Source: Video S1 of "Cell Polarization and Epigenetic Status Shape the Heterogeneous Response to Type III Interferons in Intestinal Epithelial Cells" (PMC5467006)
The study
The authors compare how mouse intestinal epithelial cells respond to two kinds of interferon (IFN), type I (IFN-β) and type III (IFN-λ3), using reporters of interferon-stimulated gene expression that can be followed in single living cells. They use a cell line, grown on standard dishes or on transwell filter inserts, and gut organoids.

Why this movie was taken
It follows the cell line under standard (2D) culture conditions; a companion movie films cells grown on transwell inserts for 21 days. The cells are a clonal line carrying Mx2tRFP, in which the red fluorescent protein TurboRFP is made under control of the promoter region of Mx2, an interferon-stimulated gene. Top row: 500 U/ml IFN-β. Bottom row: 25 ng/ml IFN-λ3. Left panels: red reporter fluorescence; right panels: the matching bright-field view. The printed clock runs from 01:00 h to 27:00 h over 105 frames, about 15 min apart; it presumably counts from IFN addition, but this is not stated. No scale bar is visible.

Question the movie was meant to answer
When, in which cells and how strongly does the Mx2 reporter come on after each interferon, and do the two differ?

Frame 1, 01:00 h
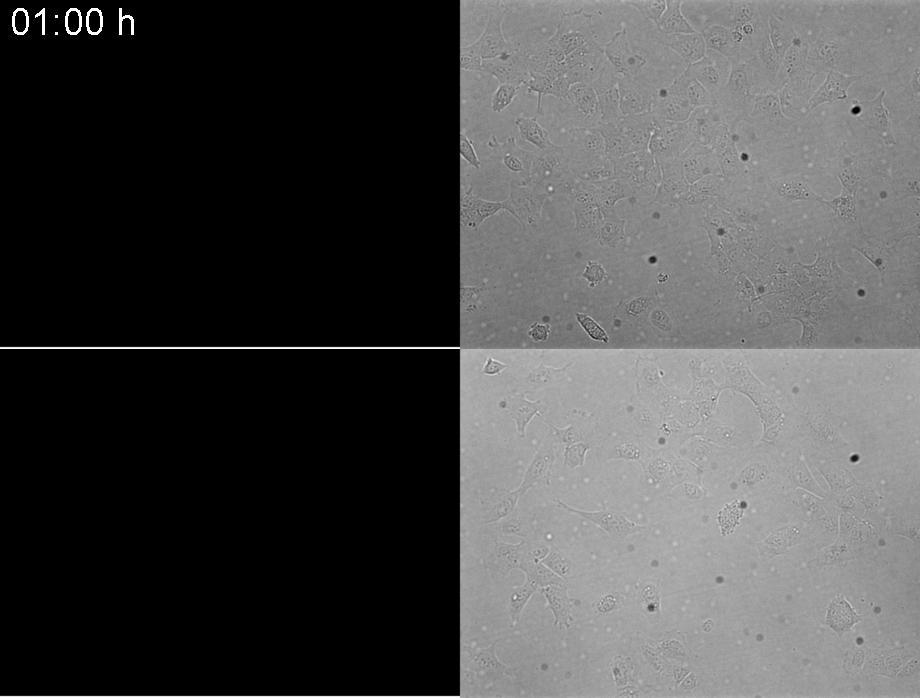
These mouse intestinal epithelial cells are set up to report when an interferon signal reaches the nucleus. From other work, IFN-β binds IFNAR1/IFNAR2 and IFN-λ binds IFNLR1/IL10RB. Both receptors rely on JAK1, whereas TYK2 is required for type I but appears dispensable for type III signalling (PMC7759678). Either way, phosphorylated STAT1 and STAT2 form ISGF3 with IRF9, which switches on antiviral genes such as Mx2. Here the Mx2 promoter region drives TurboRFP, so fluorescence reports accumulated output from that promoter rather than signalling itself. Because the two pathways largely converge, a difference between rows would probably point to receptor abundance or signal strength and duration. Because the line is clonal, differences between neighbours would more likely reflect cell state or chance than different reporter insertions.

At 01:00 h the reporter is silent in both populations: no cell rises above background, so basal promoter activity is below detection at this display setting. If the clock counts from IFN addition, signalling could already be under way, since TurboRFP must still be transcribed, translated and matured. The cells are mostly flat and spread, in loose islands with open gaps, and a few are compact and granular. They have not formed a closed epithelial sheet, and polarity cannot be judged. Thin, low-contrast cells are easily missed in the IFN-λ3 field at this time point, so its sparse look is not a reliable cell count.

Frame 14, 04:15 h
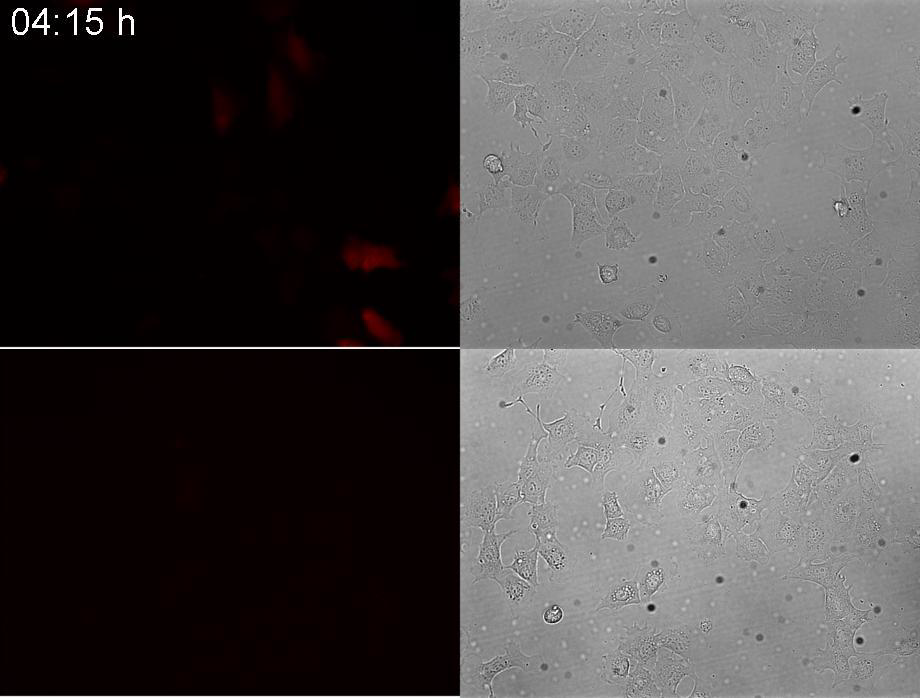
The IFN-β-treated cells are now making TurboRFP, at very different rates. A trace appears in one cell at the field edge by about 02:30 h, about half a dozen labelled cells are detectable by 03:15 h, and these brighten over the next hour while fainter cells join them. A stable protein made continuously would accumulate this way, and the lag probably reflects transcription, translation and fluorophore maturation after ISGF3 reaches the promoter.

Roughly eight cells are clearly bright by 04:15 h. Several neighbours in the central and left islands, bathed in the same IFN-β, carry only a trace, and many others are still dark. Limited access to IFN-β is therefore unlikely to explain the pattern; the cells probably differ in receptor or STAT levels, chromatin state or the chance timing of promoter firing.

The IFN-λ3-treated cells show no convincing induction: their faint, even glow does not follow cell outlines, so it is background. One very faint patch, in the same place since about 03:45 h, could be a first responder but is too weak to call. Both populations keep migrating, and the IFN-λ3 field now shows many well-spread cells, so sparse cells cannot explain its silence. Slower or weaker signalling remains possible.

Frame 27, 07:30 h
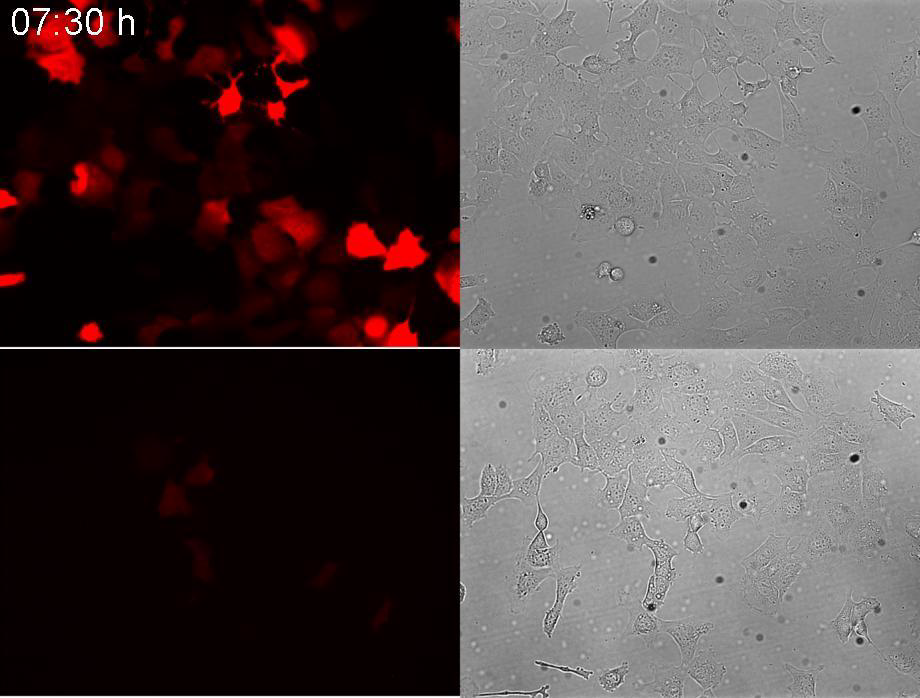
IFN-β is now driving the Mx2 reporter in much of the population; label above background covers nearly half of the field, against about 2% under IFN-λ3. Cells that started early accumulated TurboRFP until many saturate the display, so their further gain is hidden. The central- and left-island neighbours that carried only a trace at 04:15 h are plainly labelled from about 05:15 h, so the earlier contrast was partly one of rate or timing, although some cells remain undetectable.

The IFN-λ3-treated cells have begun to respond. A trace strengthens in one place through 05:15 h and becomes a clear cell by 05:45 h, an adjacent cell follows by 06:00 h, and about six glow faintly by 07:30 h. The labelled area trails IFN-β by about three hours, but slow accumulation would also cross the detection threshold late. Fewer available receptors or weaker STAT activation could explain it; neither is measured here.

Interferon has not stopped responders dividing. In the left IFN-β island, a labelled cell contracts at 06:45 h, is round at 07:00 h, appears as two touching bodies at 07:15 h and flattens from 07:30 h, which is a well-resolved probable division. Its sharp brightening on rounding reflects thickness. Near the top, one bright cell rounds at 07:15 h and appears as two bodies at 07:30 h, probably another division, while its neighbour retracts into a compact body with thin processes.

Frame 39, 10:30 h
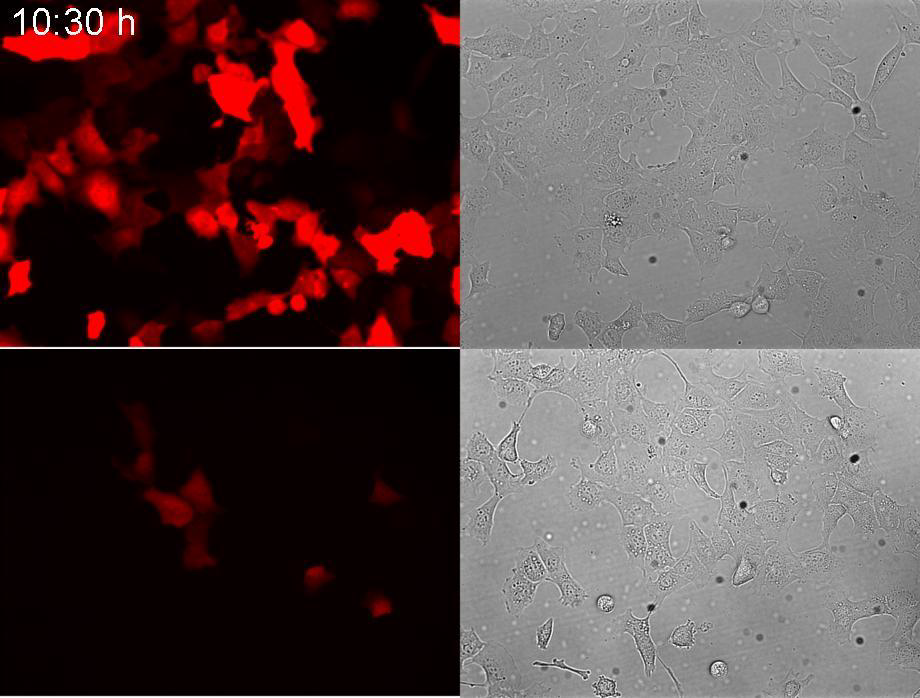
IFN-β keeps the Mx2 promoter active and its dimmer cells catch up: TurboRFP rises through the central and left islands, and label covers about 60% of the field. Some cells toward the right still show almost none, so the response remains uneven.

Cell division also alters the readout. One dim cell rounds up and brightens sharply at 09:00, splits into two small round bodies at 09:15 and is replaced by flat, dim cells by 09:45: a probable division. The brightening is too quick for promoter activity and is probably thickness. Near the top, the neighbour that had retracted by 07:30 spreads again by 08:30 and still saturates the display, so its retraction was reversible and its high TurboRFP is real; the two bodies beside it spread too and stay saturated.

IFN-λ3 mainly deepens the response in cells already responding, and recruits few others: about eight or nine are visible over roughly 5% of the field, including a lone cell on the right that shows a trace by 09:00 and is clear by 10:00, while most neighbours stay dark. A uniform delay fits this poorly; a limiting receptor or signalling component in most cells is plausible. Several responders are adjacent, perhaps sisters sharing an inherited state, though lineage was not seen.

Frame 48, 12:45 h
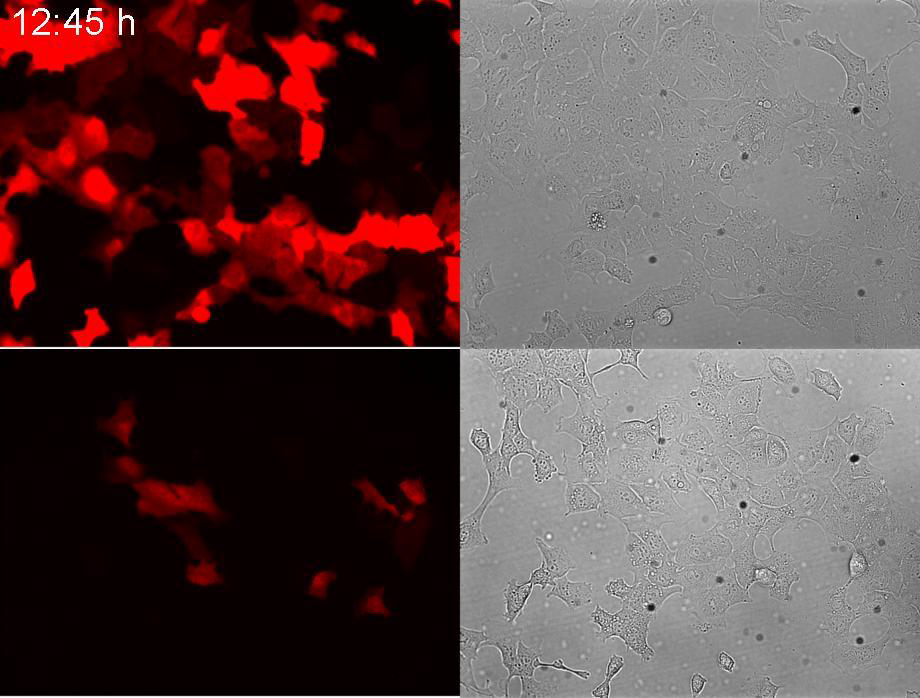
Cell division is multiplying reporter-positive cells in both populations. Under IFN-β, two adjacent labelled cells at the lower centre, round at 10:30, each become a pair by 11:00. A third is round at 11:15 and small round bodies by 11:30, and a bright cell near the top is round at 11:30 and two bodies at 11:45. These flatten within about half an hour, and most dim as they do so, which fits both sharing of TurboRFP between daughters and thinning. Meanwhile the lower-central responders close into a continuous group as bright and dim neighbours spread and join. Most hold their TurboRFP or gain more, and a very faint signal now outlines cells toward the right that were almost dark at 10:30. These look like late or weak responders rather than cells unable to respond.

Under IFN-λ3, the lone responder on the right rounds up at 10:45, appears as two bodies at 11:00 and flattens into two labelled neighbours by 11:30. This is the first clear case in this field of adjacent responders being probable sisters. A separate, dimmer cell beside them becomes visible from about 11:15, so new cells are also switching on. Many other cells, including some that round up, stay dark, so cell thinness cannot explain their silence; the response remains restricted to a minority.

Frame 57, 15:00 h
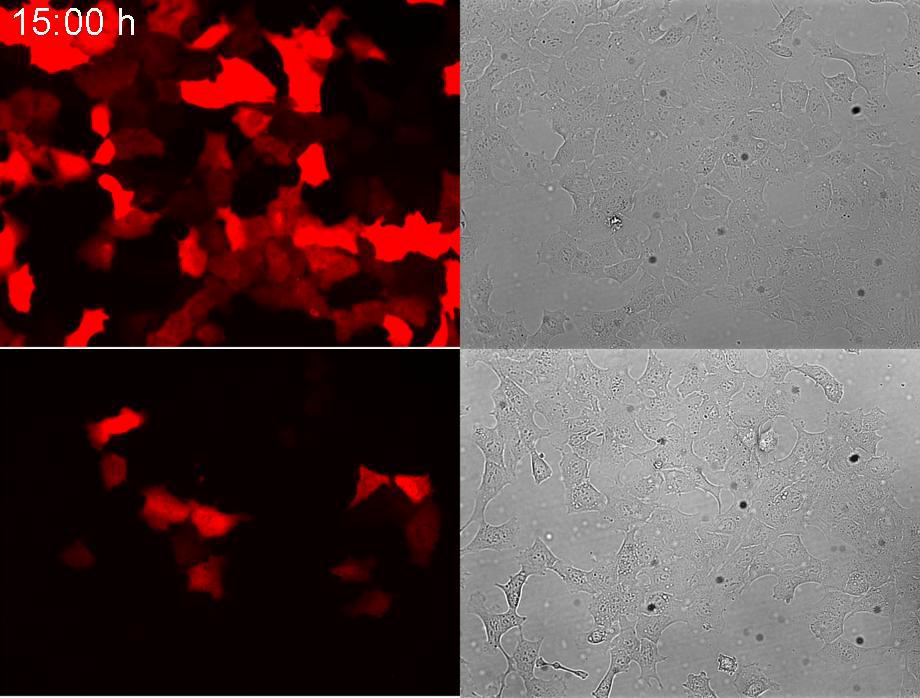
The IFN-λ3 response is still building, mostly inside cells that had already responded. The uppermost responder and the pair on the right gain TurboRFP steadily, the first about fourfold on the display and now nearly saturating, which suggests continued Mx2 promoter output. Recruitment continues slowly: a cell left of the main cluster, just detectable around 12:45, becomes clear by 15:00, and faint traces appear near the top from about 14:00. About a dozen cells are now visible over roughly 12% of the field, still a minority of an increasingly crowded population. Two responders at the lower right dim as they spread, so thinning probably masks any gain there.

Under IFN-β, label covers about 80% of the field and the lower-central group looks more even, while saturated cells persist beside very faint ones. A round labelled cell below that group gives way to two bodies at 13:00, then flatter, dimmer cells by 13:30: another probable division. In the left island, a saturated cell abruptly contracts between 14:00 and 14:15, trails a thin process, looks two-lobed at 14:45 and is elongated by 15:00; this could be rear detachment or division. Just above it, a second saturated cell narrows to a lens at 14:45 and appears as two saturated bodies at 15:00, so division is likely. None of these sudden changes needs new induction.

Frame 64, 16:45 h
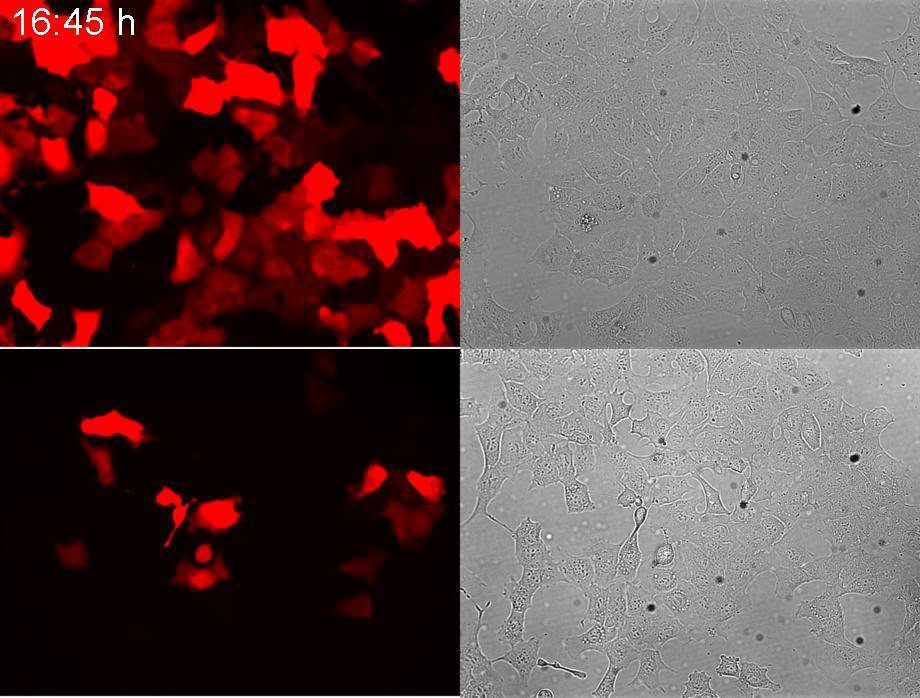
The IFN-λ3 response changes little in extent over this interval: the same minority carries TurboRFP while most of the crowded population stays dark. The faint traces near the top resolve into two adjacent, very dim cells, supporting late, weak recruitment.

The sharpest brightening here comes from cell shape. The left cell of the central IFN-λ3 pair stays spread until about 16:00, contracts by 16:15, puts out a thin process by 16:30 and appears as two bright bodies, one with a tail, by 16:45. Retraction, division or early fragmentation are all possible. Just below the pair, a dim responder appears to round up by 16:45 and brightens within one 15-minute step, too fast for new reporter synthesis; mitotic rounding is likely, but division is not yet seen.

Under IFN-β, the bright and dim classes persist, showing that hours of continued exposure have not equalised output. Faint cells toward the right remain weakly labelled, while saturation hides further gains in the brightest.

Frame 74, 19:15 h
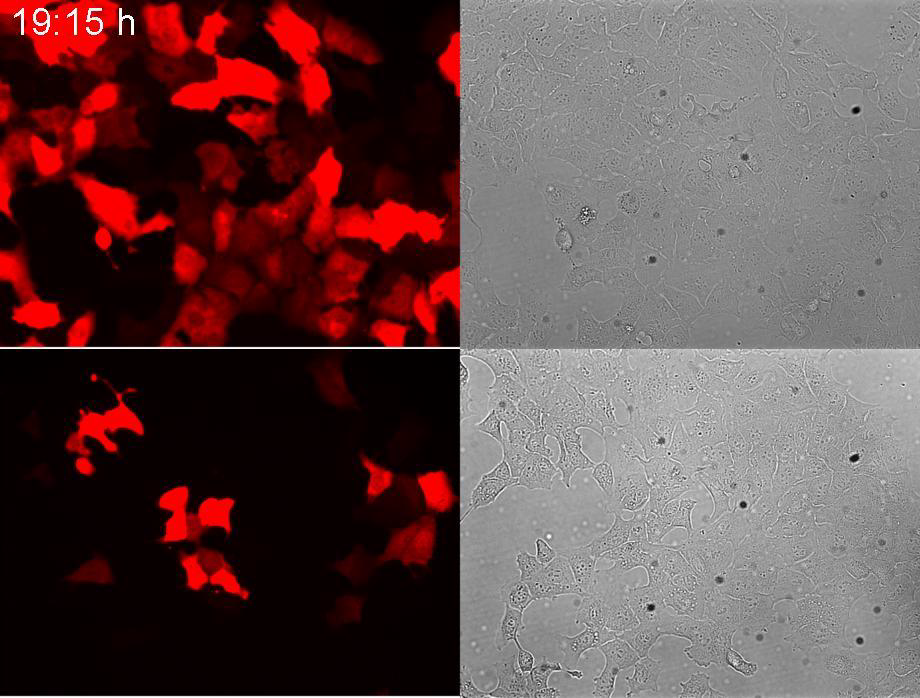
A burst of cell division among the IFN-λ3 responders, rather than a new wave of induction, drives most of the change. The dim responder rounded below the central pair at 16:45 is two small bodies at 17:00 and flat by 17:15. In the upper cluster, a dim responder is round at 17:30 and two touching bodies at 17:45, and the saturated cell above it compacts at 17:45 and separates into two parts by 18:15. The bright cell at the bottom of the central cluster contracts at 17:45 and appears as two bodies at 18:00; the right cell of the central pair rounds at 18:00 and is two bodies at 18:30. The central cell that had contracted at 16:45 is two separate saturated cells by 18:15, which favours division over fragmentation. So many responders dividing within two hours would fit small families of related cells cycling nearly together, though their ancestry was not followed. The clusters enlarge without fresh recruitment. Real gain persists in the dimmer right-hand responders, yet most neighbours remain dark.

Under IFN-β, a round labelled cell near the left edge becomes two small round bodies between 17:15 and 17:30, replaced by flatter, dimmer cells by 18:00: a clear probable division that likely passes TurboRFP to both daughters. In the neighbouring island, two dim cells contract and brighten abruptly, one by 18:30 and the other by 19:00, so shape explains their gain better than synthesis.

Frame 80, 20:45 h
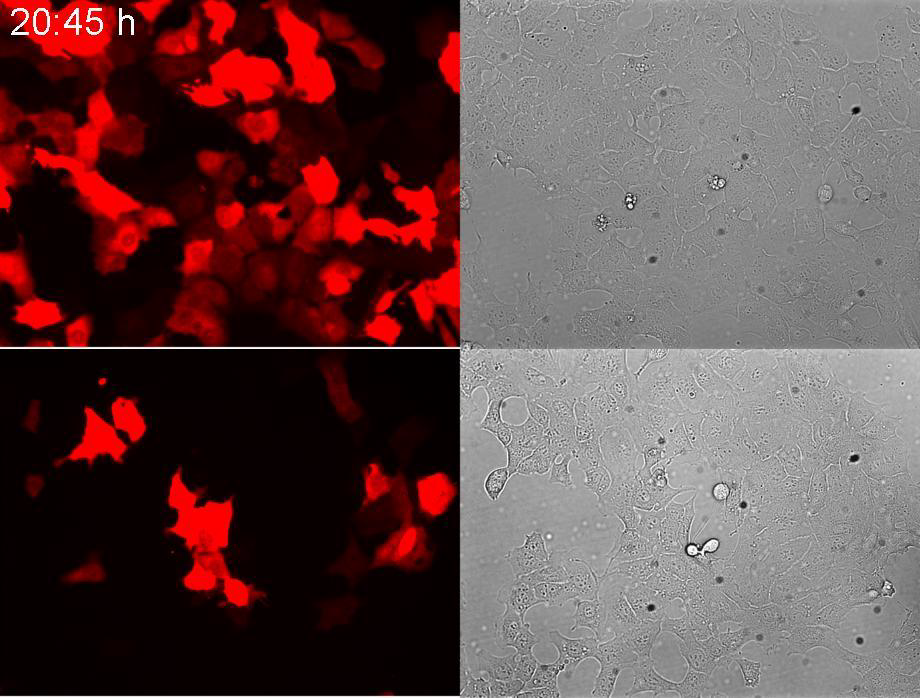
Ongoing induction is modest here; most brightness changes come from cells changing shape. Under IFN-β, the cell that had contracted below the saturated left-island cell at 19:15 elongates by 19:30 and gives way to flatter, dimmer label by 20:15. Bright field suggests two bodies there at 19:30, so it may have divided, and thickness again explains its brief brightness. In the central group, a dim cell compacts by 20:00, appears as two bright bodies at 20:30 and dims by 20:45; division is likely. Just above, a dim responder shrinks to faint remnants as a gap opens, with a bubbly, refractile body there from 19:45. This is possibly death by blebbing, but one case cannot be blamed on IFN-β.

Under IFN-λ3, very faint cells near the left edge become clearer, consistent with continued weak, late induction. Several unlabelled cells round up from about 20:15. One of them is two touching bodies by 20:30 and a refractile two-lobed pair at 20:45, so it probably divides, yet it shows no detectable TurboRFP. Poor detection in thin cells therefore cannot explain the silence of these cells. The upper responder withdraws its long process by 19:45, leaving a labelled fragment behind.

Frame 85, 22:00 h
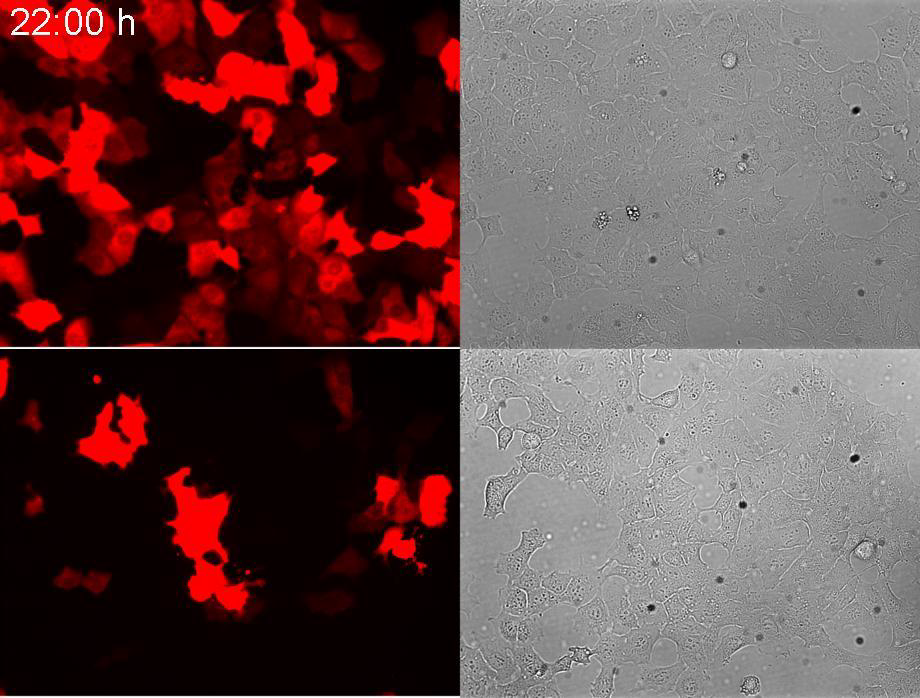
The IFN-λ3 responder group grows by division here: a lone dim cell at the lower left compacts by 21:00, becomes two small bright bodies at 21:15, and these flatten into two adjacent dim cells by 22:00. Like the lone right-hand responder that divided around 11:00, it shows that neighbouring responders can be sisters rather than independently switched on, probably because both inherit TurboRFP. The refractile two-lobed pair of unlabelled cells spreads without gaining detectable signal, so the silent state also persists through that probable division.

In the right-hand cluster, a responder brightens abruptly by 22:00 where a round cell stands in bright field, fitting rounding rather than a burst of Mx2 promoter output. Very faint neighbours beside it become slightly clearer, so weak late induction may continue.

Under IFN-β, a cell below the saturated upper group contracts at 21:15, leaves labelled specks that may be retraction fibres, and becomes two bodies by 21:45: another probable division. A saturated cell further right also shrinks and elongates, ending as two labelled patches, but migration could explain it. Overall reporter extent barely changes.

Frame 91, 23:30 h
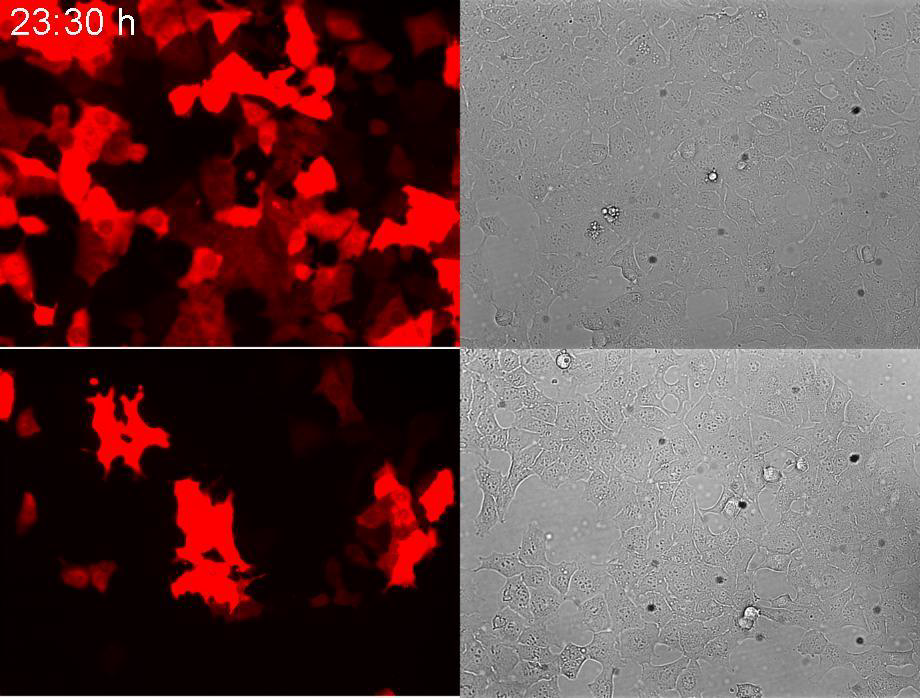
Division again reshapes the reporter pattern, while the IFN-β versus IFN-λ3 contrast hardly changes. In the right-hand IFN-λ3 cluster, one responder narrows and brightens by 22:30, rounds up at 22:45, appears as two small round bodies at 23:00 and is flat and dimmer by 23:30. This is another well-resolved probable division among IFN-λ3 responders, enlarging the cluster without new induction. The responder below it, rounded at 22:00, spreads by 22:30 yet still saturates, so its high TurboRFP is not just thickness. Several unlabelled cells also round up, still without detectable signal.

Under IFN-β, a dim responder toward the lower right rounds at 22:30, becomes two bodies at 22:45 and flattens by 23:00. In the central group, the bubbly body collapses into one compact, refractile remnant beside a labelled speck in a dark gap. This strengthens the suspicion of cell death noted at 20:45, though an isolated case still cannot be tied to IFN-β.

